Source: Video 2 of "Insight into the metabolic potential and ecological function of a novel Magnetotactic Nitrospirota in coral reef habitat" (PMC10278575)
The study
The authors use microscopy and genomics to characterise XS-1, an uncultivated magnetotactic bacterium (a cell that makes magnetic crystals and orients in magnetic fields). It was magnetically enriched from South China Sea coral reef sediment kept in the laboratory for about 5 years.

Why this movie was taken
It is part of the basic description of how XS-1 cells swim. Cells in a hanging drop of water are viewed by light microscopy (the methods give differential interference contrast) under an applied magnetic field. No fluorescent marker is used. The bright, near-vertical line is the droplet edge; the water is probably to its right. In a similar still image the field points from right to left; the direction is not printed here. Coloured crosses (red, blue, green) are a tracking overlay added by the authors, who measured speeds with the MTrackJ plugin of ImageJ; the colour code is not explained. Single view, 90 frames; frame interval not stated. Scale bar 10 µm.

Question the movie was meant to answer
How do individual cells move at and near the droplet edge in a magnetic field?

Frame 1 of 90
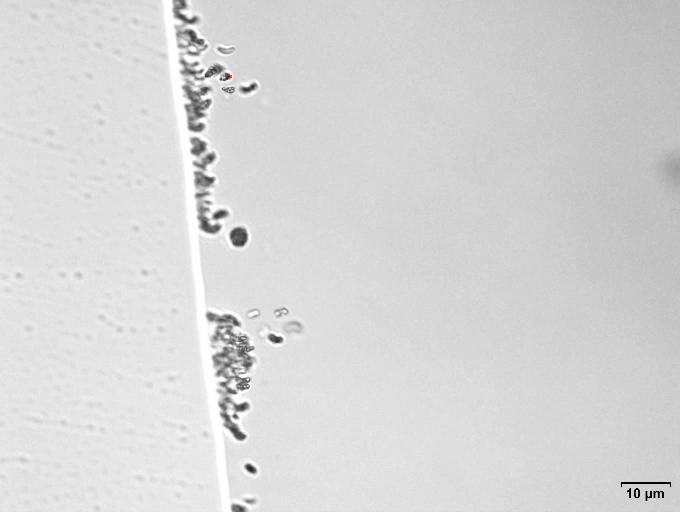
Magnetotactic cells have gathered at the edge of the drop, as expected if the field has already guided them there. In other magnetotactic bacteria, a chain of membrane-bound magnetic crystals, the magnetosomes, acts as a compass needle: the field turns the cell passively, and flagella supply the thrust. In sediment, this confines the search for a preferred, often low, oxygen level to roughly one dimension, with chemical sensing setting when the cell stops or reverses. Here the air-water boundary blocks further travel, so the movie can probe whether cells held against it keep pushing, or turn and leave.

The cells form a layer only a few cells deep along the boundary, broken by a gap and thickened into a mound roughly 25 µm long, while the open water is almost empty. Such one-sided crowding favours directed swimming over random spreading, though attraction to oxygen or sticking to the surface could contribute. Short, curved rods about 3 µm long lie just off the crowd, and one already carries a tracking mark. They could be arriving, departing or drifting; a single frame cannot tell. The larger round body near the gap may be another organism or a clump; its shape alone does not identify it as XS-1.

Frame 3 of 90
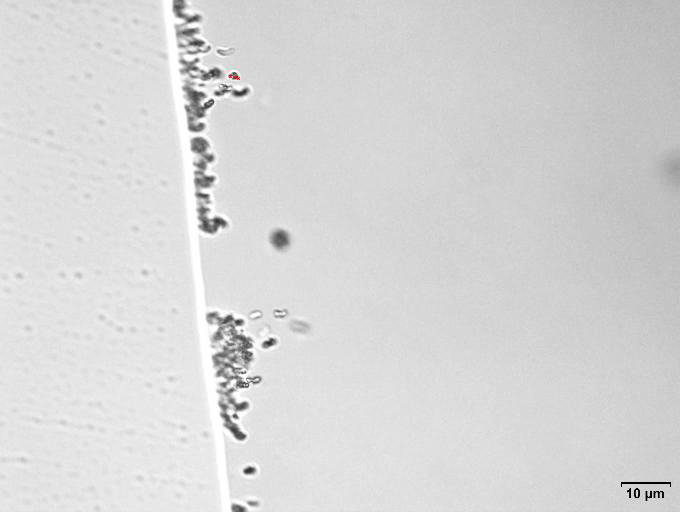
The round body beside the gap is actively swimming, which weakens the idea of a passive clump. It leaves the edge almost perpendicularly, covering about 2 µm in the first step and 6 µm in the next, then blurs as it moves out of focus. Nearby cells barely shift, so flow in the drop is an unlikely cause. At about 3.5 µm across, with a grainy surface, it could be a multicellular magnetotactic prokaryote: in those organisms, known from marine sediments, sudden runs away from a drop edge ("ping-pong" or escape motility) come from changed flagellar drive while the field still holds the axis. That identity is a guess; a large coccus or small protist remains possible.

The tracked cell moves only about 1–2 µm outward. The dark curved rod beside it changes tilt and shifts slightly toward the crowd, probably turning about its long axis. The mound and layer keep their outline, so most cells stay held at the boundary.

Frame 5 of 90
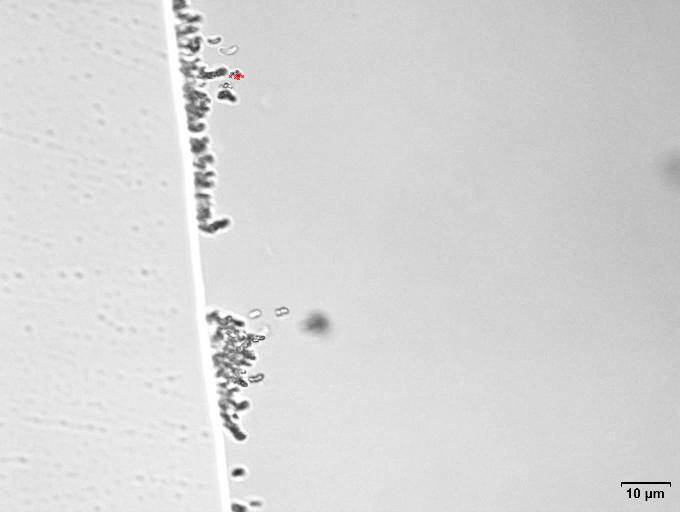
Single cells are now pushing back toward the drop edge, which supports active swimming that keeps the crowd in place. The dark curved rod near the tracked cell, a dark cell at the mound and another below it each move about 2–3 µm inward over two frames, and the one at the mound reaches its surface. Two rods beside the mound hardly move, so a shared inward flow is unlikely. In XS-1 the thrust is presumably flagellar, with the magnetosomes holding the axis. Exchange may run both ways: one curved rod now stands clear of the upper layer, while the tracked cell shifts under 1 µm, too little to call a run.

The round swimmer covers about 10 µm per frame, roughly ten times faster, but curves until it travels nearly parallel to the edge. That weakens my earlier escape-run idea, since a magnetically held run should stay near the probable field axis. A weakly aligned or non-magnetic swimmer, such as a small protist, becomes more plausible.

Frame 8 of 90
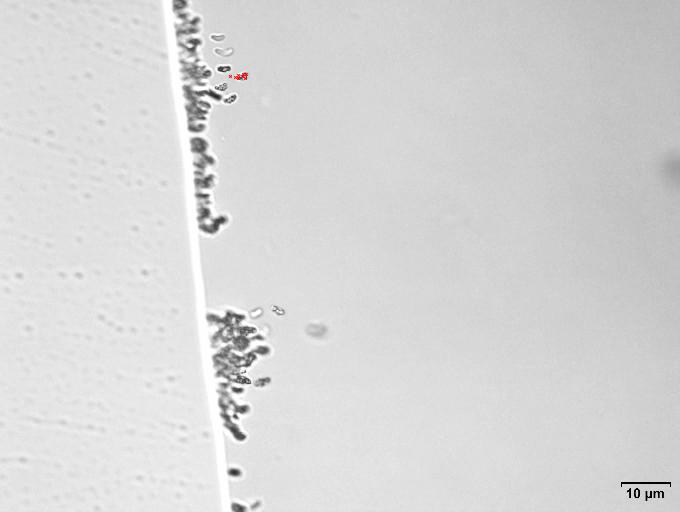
The round swimmer has turned back and driven into the mound, completing an out-and-back trip. It covers about 8 µm toward the crowd in one frame and 6 µm in the next, then slows to 2–3 µm as it wedges among the packed cells, as active thrust against a barrier would. I dismissed ping-pong motility too readily: an outward run followed by return to the same boundary fits it, although the curved path is atypical and a small protist bouncing around remains possible. A dark cell now protrudes beside it, perhaps displaced by the impact. The faint body left farther out is a separate, slowly moving cell.

XS-1-like rods keep exchanging slowly. Of two overlapping rods below the tracked cell, one slides about 2 µm in to touch the layer while the other stays outside. The tracked cell creeps about 1 µm outward. Neighbours moving oppositely argue for individual propulsion, though steps this small could partly be jostling.

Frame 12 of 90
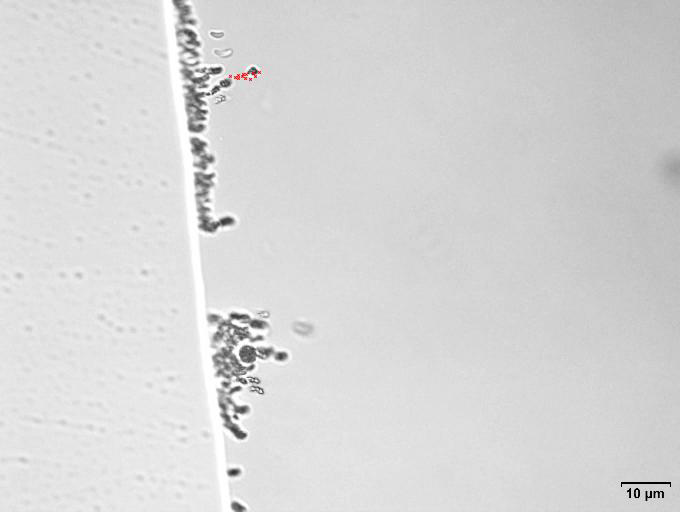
XS-1-like cells are both leaving and rejoining the crowd, mostly along a line roughly perpendicular to the drop edge. This is consistent with magnetosomes holding each cell's axis while its motor probably drives it either way, although turning around between trips isn't excluded. The dark cell protruding from the mound moves out about 4 µm in four frames, and a second lines up behind it. The tracked cell gains 2–3 µm outward. Over the same interval a rod above the mound moves in about 3 µm to touch it, and the out-of-focus cell farther out comes in by a similar distance. Opposite motion a few micrometres apart argues against flow.

I suggested that the round swimmer's impact displaced the protruding cell, but this looks insufficient: the swimmer shifts only 2–3 µm, mostly along the edge, and another cell pokes out 1–2 µm across the gap with no such neighbour. The swimmer now stays lodged, perhaps trapped or still pushing.

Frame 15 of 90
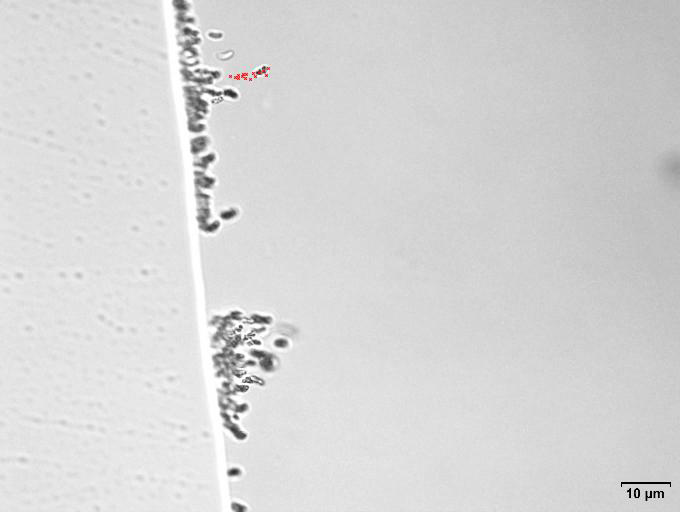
The round swimmer was not trapped: it works free of the mound. It creeps under 1 µm along the edge, then speeds up to nearly 3 µm per frame and turns outward, about 4–5 µm in all, starting to blur as it moves out of focus. Accelerating as the packing loosens suggests active thrust rather than drift. A second departure strengthens the ping-pong reading, though a protist nosing through the crowd remains possible. The cells behind it leave a more open patch, so neighbours are probably packed by swimming pressure or weak contact rather than glued.

My claim that movement runs mostly perpendicular to the edge was too strong. The protruding dark cell stops advancing and slides about 2–3 µm along the edge, and the cell across the gap comes free, then shifts about 1 µm the same way. A dark cell near the tracked one slides oppositely, arguing against a common current; local swirls from neighbours' flagella could contribute. The tracked cell still gains about 2 µm outward, while the out-of-focus cell approaches steadily by about 3 µm.

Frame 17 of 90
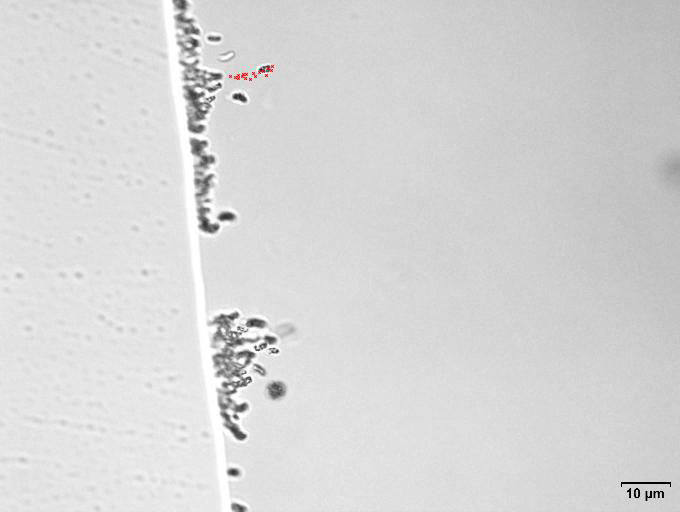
The round swimmer is turning back again, so the second outward departure I reported looks more like a curved excursion. It moves about 4 µm obliquely outward, then about 3 µm mostly along the edge and slightly inward. That weakens the ping-pong reading, which expects a run and return along the field axis. A loosely aligned swimmer or a small protist fits at least as well, though motion through the depth of the drop could hide part of the path.

XS-1-like rods keep trading places where it left. The dark cell outside the mound slides about 2 µm in to touch it, while a rod just beside it edges out by nearly as much, again favouring individual propulsion over a shared current. Near the tracked cell, which gains less than 1 µm, a dark rod separates from the layer and moves out about 2 µm. The cell across the gap hardly travels but swings until it lies roughly perpendicular to the edge; magnetic torque could realign it, but so could the curved rod rolling or contact with its neighbour.

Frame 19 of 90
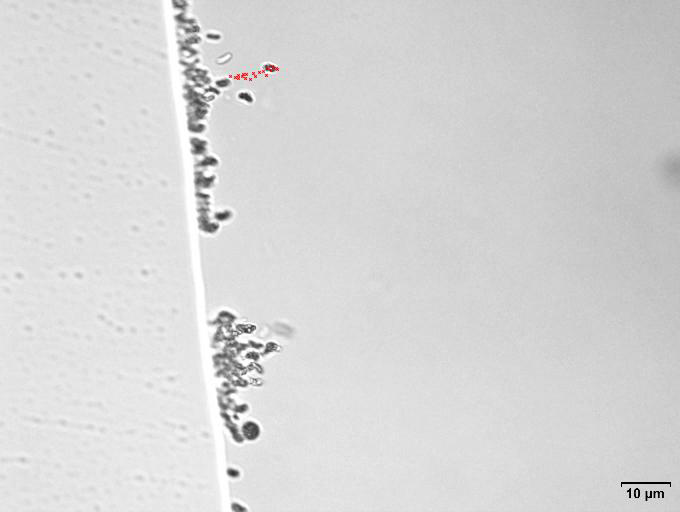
The round swimmer has completed another loop back to the crowd, striking it at a different place from where it left. It moves about 6 µm obliquely inward, then 3–4 µm mostly along the edge, sharpening into focus and ending against the mound's far tail, away from the gap. Leaving and returning by different curved routes fits poorly with runs along a fixed magnetic axis, although changing depth hides part of the path. A small protist, or a swimmer only loosely held by the field, remains more plausible than strict ping-pong motility.

XS-1-like rods continue their slower exchange. A dark rod at the mound's gap-side shoulder moves about 2 µm inward and merges with the packed cells, while near the tracked cell another rod slips 1–2 µm out of the layer. The tracked cell gains only about 1 µm. Across the gap, the rod that had swung perpendicular tilts away again as it moves in under 1 µm to touch the layer. This weakens lasting magnetic realignment as the cause of its swing; rolling or contact fits better.

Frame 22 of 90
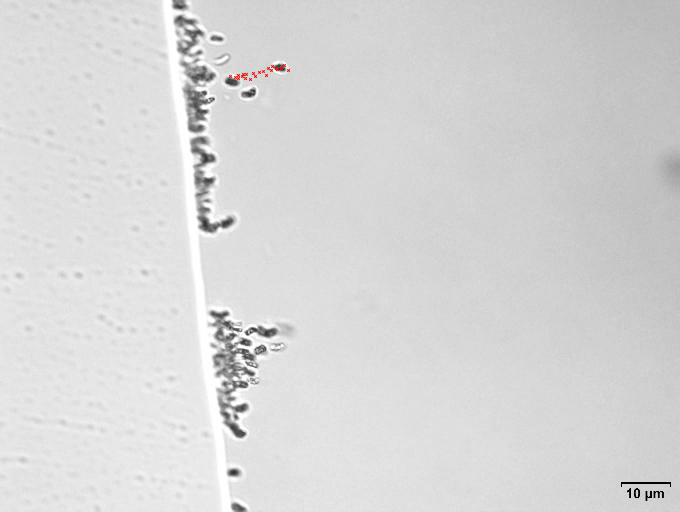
The round swimmer touches the crowd only briefly this time, then speeds away. It covers about 6 µm and then nearly 10 µm, angling outward but mostly along the edge, and is out of view by this frame. Such a run at nearly full speed is active propulsion, but the oblique path again fits loose or absent magnetic guidance better than strict ping-pong motility. Its identity stays open.

Meanwhile, the mound's outer face loosens as small XS-1-like cells separate. A dark cell near its gap-side shoulder moves out about 4 µm in three frames, slowing as it meets or overlaps the nearly stationary out-of-focus cell. Beside it, one apparent protruding cell resolves into two, probably overlapping cells sliding apart; division cannot be inferred. This loosening happens mainly well away from where the swimmer touched, so individual motility or local jostling is likelier than its push. The tracked cell and a rod behind it each gain about 2 µm outward. Across the gap, the touching rod shifts 1–2 µm and tilts back, more like pivoting or rolling than steady magnetic alignment.

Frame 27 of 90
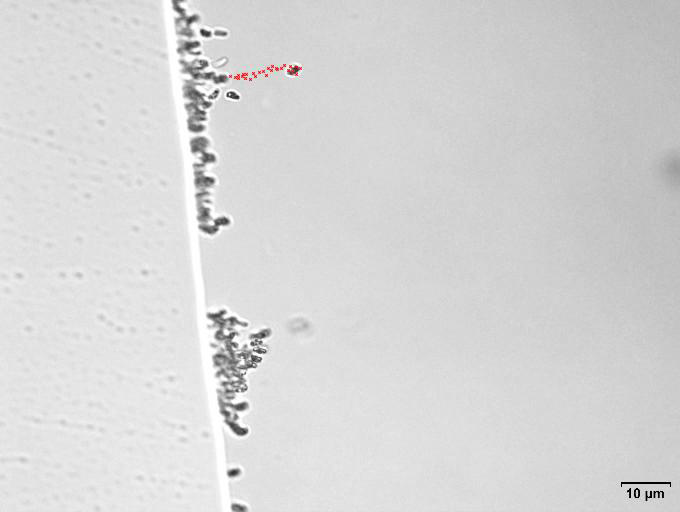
XS-1-like cells are now mostly rejoining the crowd, so the loosening I described at the mound's outer face was temporary exchange rather than the start of dispersal. The pale cell outside the mound moves in about 3 µm over five frames and merges with its neighbours, while the dark shoulder cell slips back about 1 µm. Near where the tracked cell set out, one rod returns about 2–3 µm to touch the layer. A second creeps outward for two more frames at about 0.5 µm per frame, then turns back abruptly and covers about 4 µm in three frames, so its inward swimming is more than twice as fast as its outward swimming.

Two cells move the other way. The tracked cell gains nearly 3 µm outward, and the out-of-focus cell, which had approached and then stalled, retreats about 3 µm. Opposite motion beside both groups again argues against a shared current. The reversals could come from changed flagellar drive along a magnetically held axis, but turning at this resolution could be missed.

The rod across the gap still swings as it settles about 1 µm inward, consistent with pivoting against a neighbour. The round swimmer does not reappear.

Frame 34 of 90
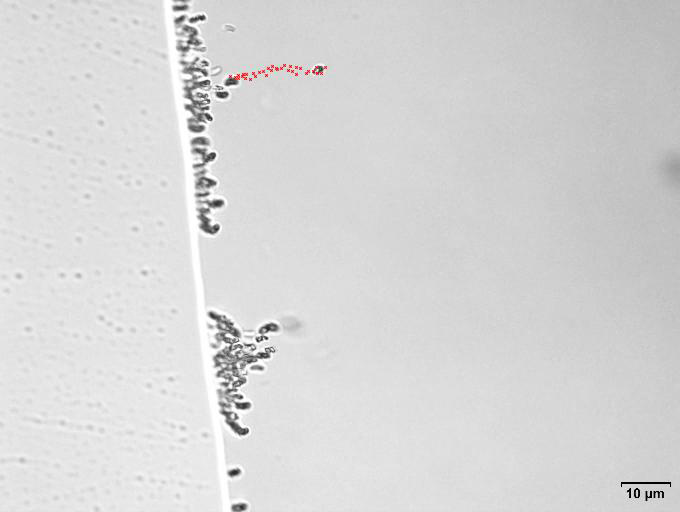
The tracked cell now shows sustained outward swimming: it gains about 5 µm in seven frames, making roughly 18 µm of nearly straight travel from the crowd. I held back from calling its early small steps a run, but such persistence in one direction is hard to get from jostling or random motion. Magnetosomes probably hold its axis while flagella drive it away from the edge; reversed drive, opposite magnetic polarity or repulsion from oxygen could each explain that direction.

Near its starting point, two rods first slip back into the layer, then two dark cells emerge about 2 µm, so exchange continues. The mound's shoulder cell advances 1–2 µm as the out-of-focus cell, which had been retreating, returns about 2 µm toward it, and the outer face loosens again.

Across the gap, the pivoting rod slides 3–4 µm along the layer while its end neighbour stays put. That weakens my view that it was settling, and favours weak contact over adhesion.

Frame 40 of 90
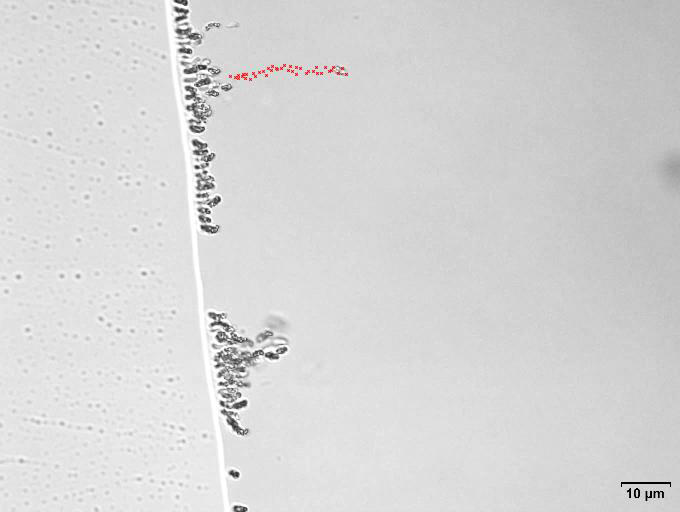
XS-1-like cells probably hold the edge by pressing against it pole-first. With focus now shifted onto the layer's inner row, many rods there stand roughly perpendicular to the boundary, as expected if magnetosomes hold them near the probable field axis while flagella push. Close packing could also line them up, and the newly visible graininess inside them comes with the refocusing.

The tracked cell keeps swimming outward, gaining about 4 µm in six frames for a total near 22 µm, still almost straight. This steady course along a similar axis strengthens the case for guided propulsion, without showing why it heads away.

At the mound, two neighbouring cells extend outward about 3 µm, mostly in the last few frames, after the out-of-focus cell has come in 2–3 µm and stalled. Opposite motion again argues against a current. Farther up the layer, a dark rod emerges about 3 µm toward the free rod. The sliding rod across the gap now only tilts in place.

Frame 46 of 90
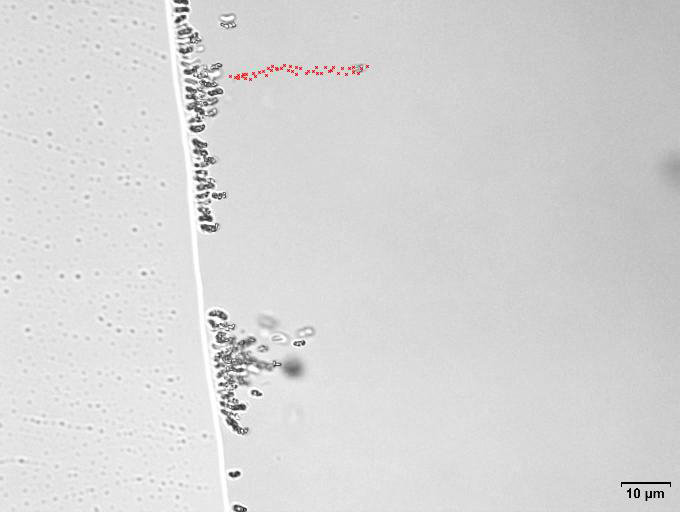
A fast round swimmer, probably the one seen earlier, is patrolling the crowd's outer face. It comes in from beyond the mound's tail, running parallel to the edge at about 6–8 µm per frame, slows to about 2 µm as it meets the mound's flank, then swings outward about 6 µm and blurs. This path lies across the probable field axis, so weak or absent magnetic guidance fits better than ping-pong motility.

The mound's leading XS-1-like cells had already begun separating before it arrived: a dark rod gains about 4 µm outward and a brighter neighbour nearly 6 µm, while the out-of-focus cell moves slightly in. Their own motors therefore probably drive this. One small cell that leaves the flank just after contact could have been nudged or carried in the swimmer's wake.

The tracked cell continues outward, about 4 µm in six frames and 26 µm in all. Farther up, a dark rod advances about 3 µm and draws level with the free rod.

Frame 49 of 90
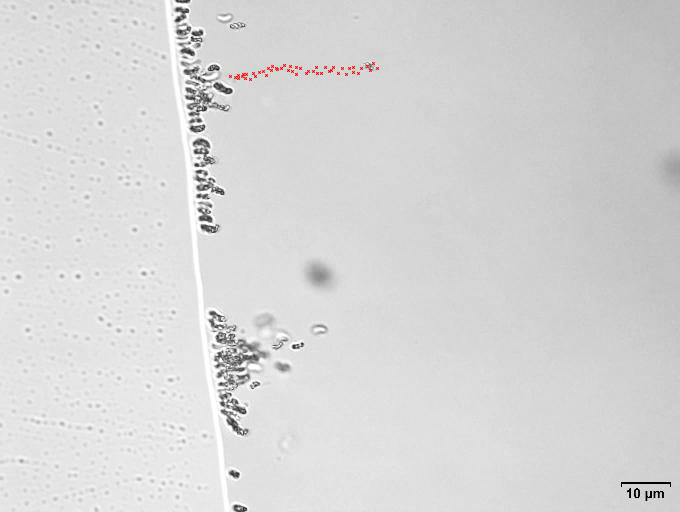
The round swimmer is following a smoothly curved path that probably brings it back toward the crowd again. It holds about 8–9 µm per frame while its heading swings from outward, to parallel with the edge, to inward, roughly 100° in three frames. Steady speed through such a turn suggests steered swimming without a fixed magnetic axis, which again fits a protist or weakly guided cell better than ping-pong motility. Its blur means that depth hides part of the route.

XS-1-like cells meanwhile separate from the mound at their own pace. The brighter leading cell and a smaller one behind it each gain about 3 µm outward, while the dark rod between them stalls. A cell at the mound's tip becomes isolated, moving only about 1 µm as its neighbours draw back. The one I thought might be in the swimmer's wake stops travelling outward and slips 1–2 µm along the edge. Higher up, the advancing dark rod passes the nearly still free rod by about 2 µm, evidence for individual propulsion. The tracked cell adds nearly 2 µm.

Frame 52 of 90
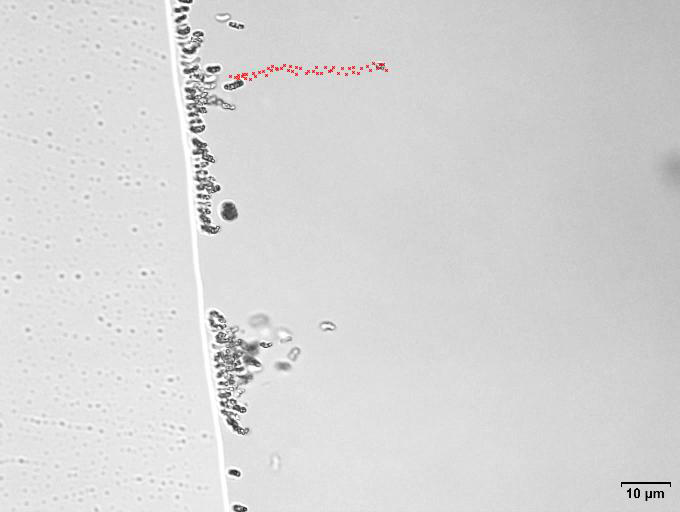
The round swimmer does come back to the crowd, and it brakes just before arriving. It covers about 8–9 µm in each of the first two steps, angling inward, then about 5 µm while turning almost straight toward the edge, and sharpens into focus beside the layer across the gap from the mound. A lower swimming speed near the boundary could explain the braking, though movement through depth may hide part of the last step. In focus it shows a lobed, grainy surface, which suits a multicellular magnetotactic prokaryote better than its curved path does; a protist remains possible.

XS-1-like cells are partly rejoining the mound. Two small cells return about 2–3 µm, including the one I suspected of being caught in the swimmer's wake, so that encounter did not displace it lastingly. The leading cell still gains 1–2 µm outward, changing tilt as a curved rod would if it rolled. The tracked cell adds 2 µm for about 30 µm in all, while back near its starting point a dark rod moves out about 2 µm.

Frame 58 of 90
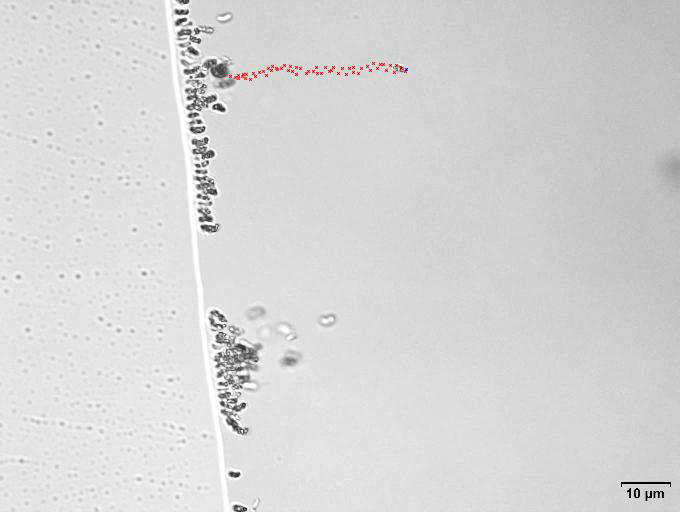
The round swimmer makes another hop along the crowd. It leaves at about 2 µm per frame, speeds up to 10 µm per frame, then curves inward and slows to about 4 µm per frame as it enters the layer near where the tracked cell began. It stays sharp during the slow departure, so depth hides little motion there, and slower swimming beside the boundary looks real. The looping path still argues against strict ping-pong motility.

XS-1-like rods reverse without its help. The dark rod that had passed the free rod comes back about 6 µm and joins the layer, nearly all before the swimmer arrives, while the free rod stays put. The dark rod near the tracked cell's starting point also begins withdrawing first. Reversed flagellar drive is likely for both, though an unseen turn is possible.

Beyond the mound, a pale rod travels about 9 µm mostly along the edge, so not every rod follows the presumed field axis. The tracked cell still gains about 4 µm outward; its newest mark changes type, without showing any reversal yet.

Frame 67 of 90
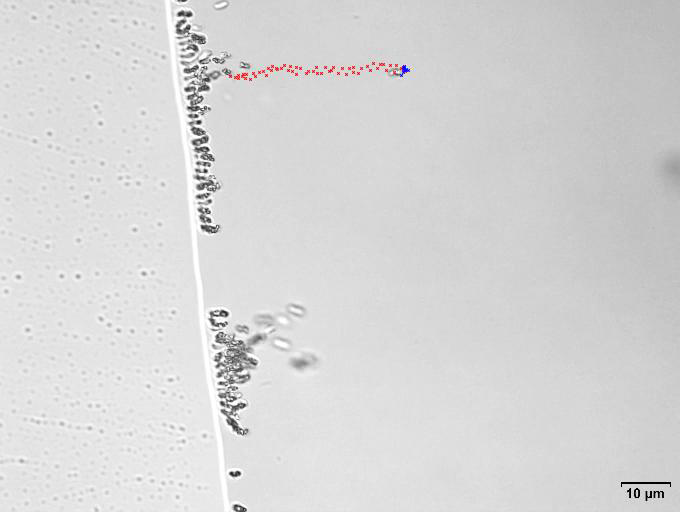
The tracked XS-1-like cell has stopped running. After about 34 µm of nearly straight outward travel, its body stays within about 1 µm for nine frames without net drift, with the new type of tracking mark piling up there, so that mark probably denotes a pause. In other magnetotactic bacteria, escape or "ping-pong" excursions from a drop edge include such a stop between the run out and the run back (PMC11480751, PMC7175107), so its flagella may have halted or be switching direction. A tether or weak thrust could also hold it, and its distance from the edge argues against physical blockage. It starts to blur in the last frame, probably a change of depth.

Elsewhere, exchange continues. The mound's bright leading cell reverses and returns steadily by about 6 µm while the dark out-of-focus cell retreats about 2 µm, again favouring individual motors over a current. The round swimmer runs away along the layer at about 5 and then 7 µm per frame and has left the field after two frames. A blurred cell left at the spot it had occupied sharpens and moves outward about 4–5 µm, mainly after the swimmer has gone, so continuing self-propulsion is likelier than its wake.

